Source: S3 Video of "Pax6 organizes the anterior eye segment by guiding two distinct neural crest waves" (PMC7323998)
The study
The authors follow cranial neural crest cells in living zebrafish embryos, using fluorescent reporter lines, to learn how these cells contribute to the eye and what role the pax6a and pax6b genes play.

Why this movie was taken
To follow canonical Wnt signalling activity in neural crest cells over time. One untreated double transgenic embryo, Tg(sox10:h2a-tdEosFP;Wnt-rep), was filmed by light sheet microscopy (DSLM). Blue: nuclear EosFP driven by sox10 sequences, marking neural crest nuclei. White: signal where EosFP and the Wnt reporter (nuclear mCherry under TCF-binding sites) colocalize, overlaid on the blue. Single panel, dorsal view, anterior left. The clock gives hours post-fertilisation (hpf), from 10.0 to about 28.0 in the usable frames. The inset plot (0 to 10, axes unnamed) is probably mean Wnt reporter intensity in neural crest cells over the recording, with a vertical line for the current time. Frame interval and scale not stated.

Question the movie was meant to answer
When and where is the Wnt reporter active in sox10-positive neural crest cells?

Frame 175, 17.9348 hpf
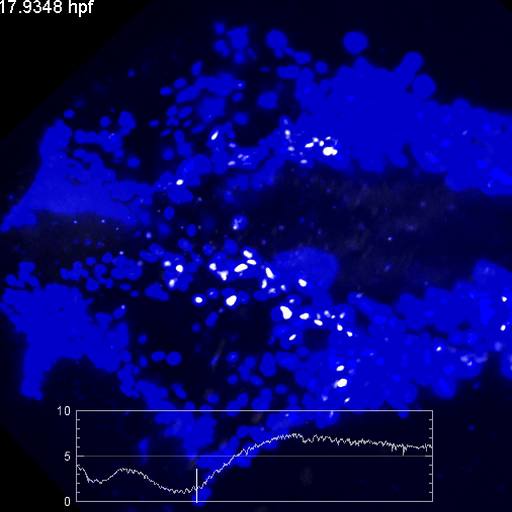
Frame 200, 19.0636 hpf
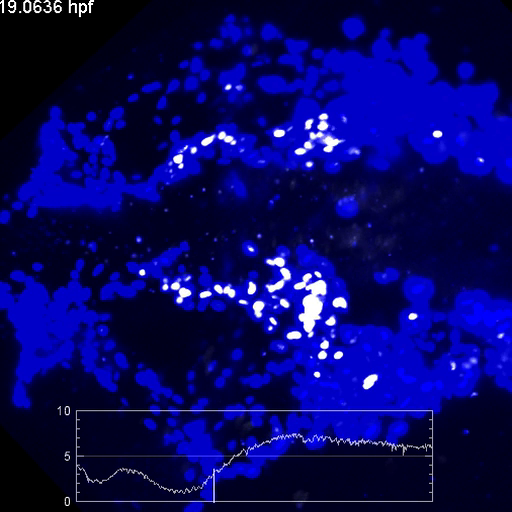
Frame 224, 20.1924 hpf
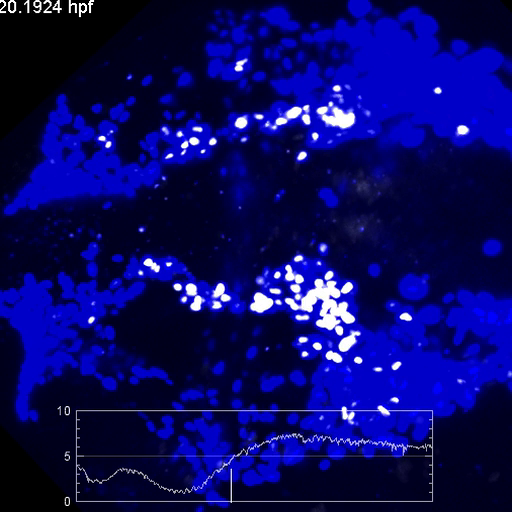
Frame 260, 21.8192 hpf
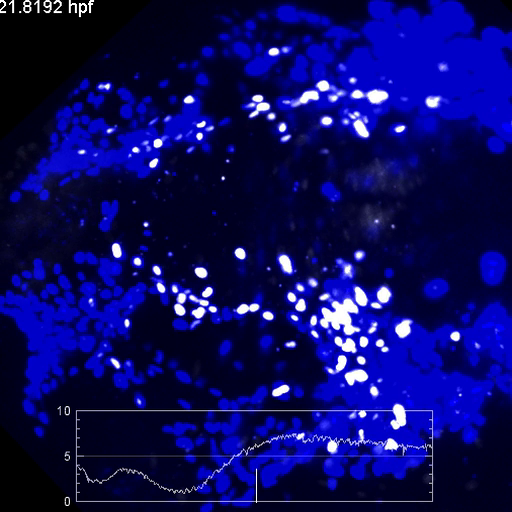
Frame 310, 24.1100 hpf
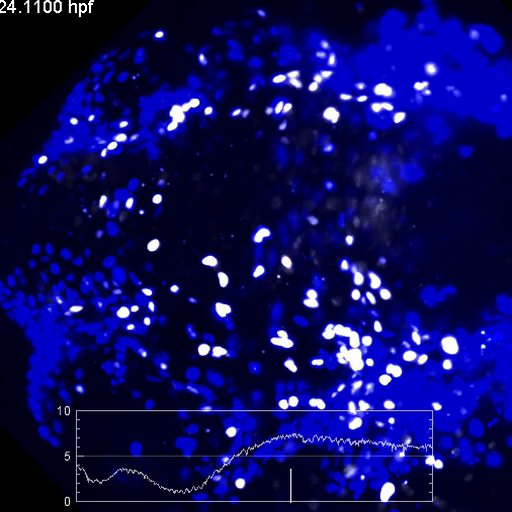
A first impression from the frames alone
An isolated Wnt-low midline object becomes a doublet, and both halves later show reporter signal. A lone large EosFP-positive object is seen at 19.1 but not at 18.8 hpf. It looks bilobed by 19.8 hpf and stays paired for about two hours. By 22.4-23.4 hpf two smaller bodies each have a pale core. If these are sister nuclei, they switched on Wnt reporter together, in place and far from the positive groups: unusually direct evidence for local activation rather than arrival of bright cells. It may instead be two overlapping cells, a dying cell or a surface cell coming into focus.

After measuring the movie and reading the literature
One midline crest cell divides; both daughters light up
In one fish embryo, one neural crest cell lying alone above the brain divides, and about two and a half hours later a Wnt-reporter overlay is repeatedly seen on both daughters while they are still side by side, although the movie alone cannot prove the signal is inside them.

One lone nucleus over the dorsal midline (1 object, 1 embryo) was flagged because it appeared, became double, and then seemed to gain Wnt reporter in both halves. What cannot be tested comes first: the movie shows the product of two channels in projection, so the reporter's depth and its presence outside EosFP-positive nuclei are unknown. A surround control was tried and is uninformative, because the surround has no EosFP.

The appearance is technical. Six nuclei appear in the same 2-min step, against none in five other transitions; the imaged volume changed.

The doubling is a mitosis. S1 proves to be the same embryo with less saturated EosFP. The nucleus rounds, forms a bar at 19.3-19.4 hpf and splits roughly perpendicular to it at 19.50 hpf. The sisters stay together about 4.4 h, then one elongates and leaves.

The reporter overlay comes late and unevenly. After division it is absent in 33 of 36 frames although EosFP is then brightest, which argues against bleed-through. Intermittent flashes follow from 21.2 hpf. From 22.1 hpf two peaks are seen in 30 of 39 frames, but both are clearly bright in only 17, and at the end one sister is 3.7 times brighter (counts also). Some overlay also touched the mother's edge, next to midline haze, so 'reporter-negative mother' is likely, not shown. The overlay axis follows the nuclear axis (12 pairs, median 7.4 degrees, shuffled 20.3, p about 0.01). This rules out one passing cell as the sole source, but not haze multiplied by EosFP. Haze is a serious rival: the paper's own S3 Fig B shows scattered reporter nuclei near the midline.

So signal on both sisters is seen; nuclear reporter is the better inference; local induction after division is untested, since nuclear mCherry lags the pathway.

The paper reports and plots the second wave and counts 23 of 47 positive cells in the distal eye at 28 hpf. Its lineage trees and second-embryo tracks carry no reporter state. Passages read in PMC8741273, PMC9395189 and PMC5929571 contain no zebrafish crest sister-pair reporter history. This is one resolved example of a published population event. Two positive sisters are expected about a quarter of the time by chance, and a second, unassignable pair looked unequal, so nothing about inheritance follows. The useful by-product is that S1 supplies a clearer EosFP channel for this reporter embryo, in which more sister pairs might be scored.

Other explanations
1) Regional or overlying mCherry multiplied by EosFP. For: Methods use 'Multiply', order relative to projection not stated; grey haze nearby after about 22.4 hpf; S3 Fig B shows scattered Wnt-reporter nuclei near the dorsal midline, apparently without mEos; flicker. Against: rises while EosFP falls; sharp separate cores at frame 268. About 28%.
2) EosFP bleed-through or conversion. Against: overlay absent when EosFP is brightest; 55 of 107 nuclei with EosFP >0.3 have overlay <30 at frame 268. About 4%.
3) Dying doublet or debris. For: fast EosFP loss, isolation, changing orientation, and a tiny nearby double speck carrying both signals. Against: plate, perpendicular split, later separation with shape change. About 5%; later death of daughters not excluded.
4) Two overlapping cells or focus change. Focus/range explains the appearance only; the doublet is excluded by S1. About 2%.
5) Non-crest identity (sox10-line-positive wanderer or a phagocyte). Not tested.

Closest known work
Nearest: PMC7323998 (source, opened): same embryo, same second wave, 23/47 positive; no single-lineage reporter history. Left as new: only the history of this one pair. PMC8741273 (opened, passages): zebrafish sox10 with 7xTCF:nls-mCherry, high/low-Wnt NC sorted at 24 hpf; same heterogeneity, no live sister pairs in passages read. PMC9395189 (opened, passages): quail TCF reporters, live reporter rise in two somite cells and a separate division; reporter time limits; not zebrafish NC sisters. PMC5929571 (opened, passages): tracking in the sox10 h2a-Eos line; no Wnt reporter in passages read. PMC9214262 (not opened; abstract opening only): trunk NC asymmetric division and fate.

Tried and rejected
Went against the reading: overlay on the mother in 10 of 14 frames, mostly at her edge; intermittent flashes at 246-261, so no clean onset and 'within minutes' cannot be claimed; 9 of 39 late frames show one peak, partly when the bodies overlap; late inequality 3.7-fold; another candidate division (S1 frame 275, x164 y284) with apparently unequal overlay in a crowded area. An earlier axis tally (13 of 13) included frames after 304; the stricter window gives 12. Surround ratio test was uninformative because EosFP is zero there. Clock digit reading failed, replaced by correlation mapping. Automatic division search gave 82 candidates, mostly false among the 14 shown, unusable for counting. S3 area shrinkage (453 -> about 200 px) reflects saturation halo and fading.

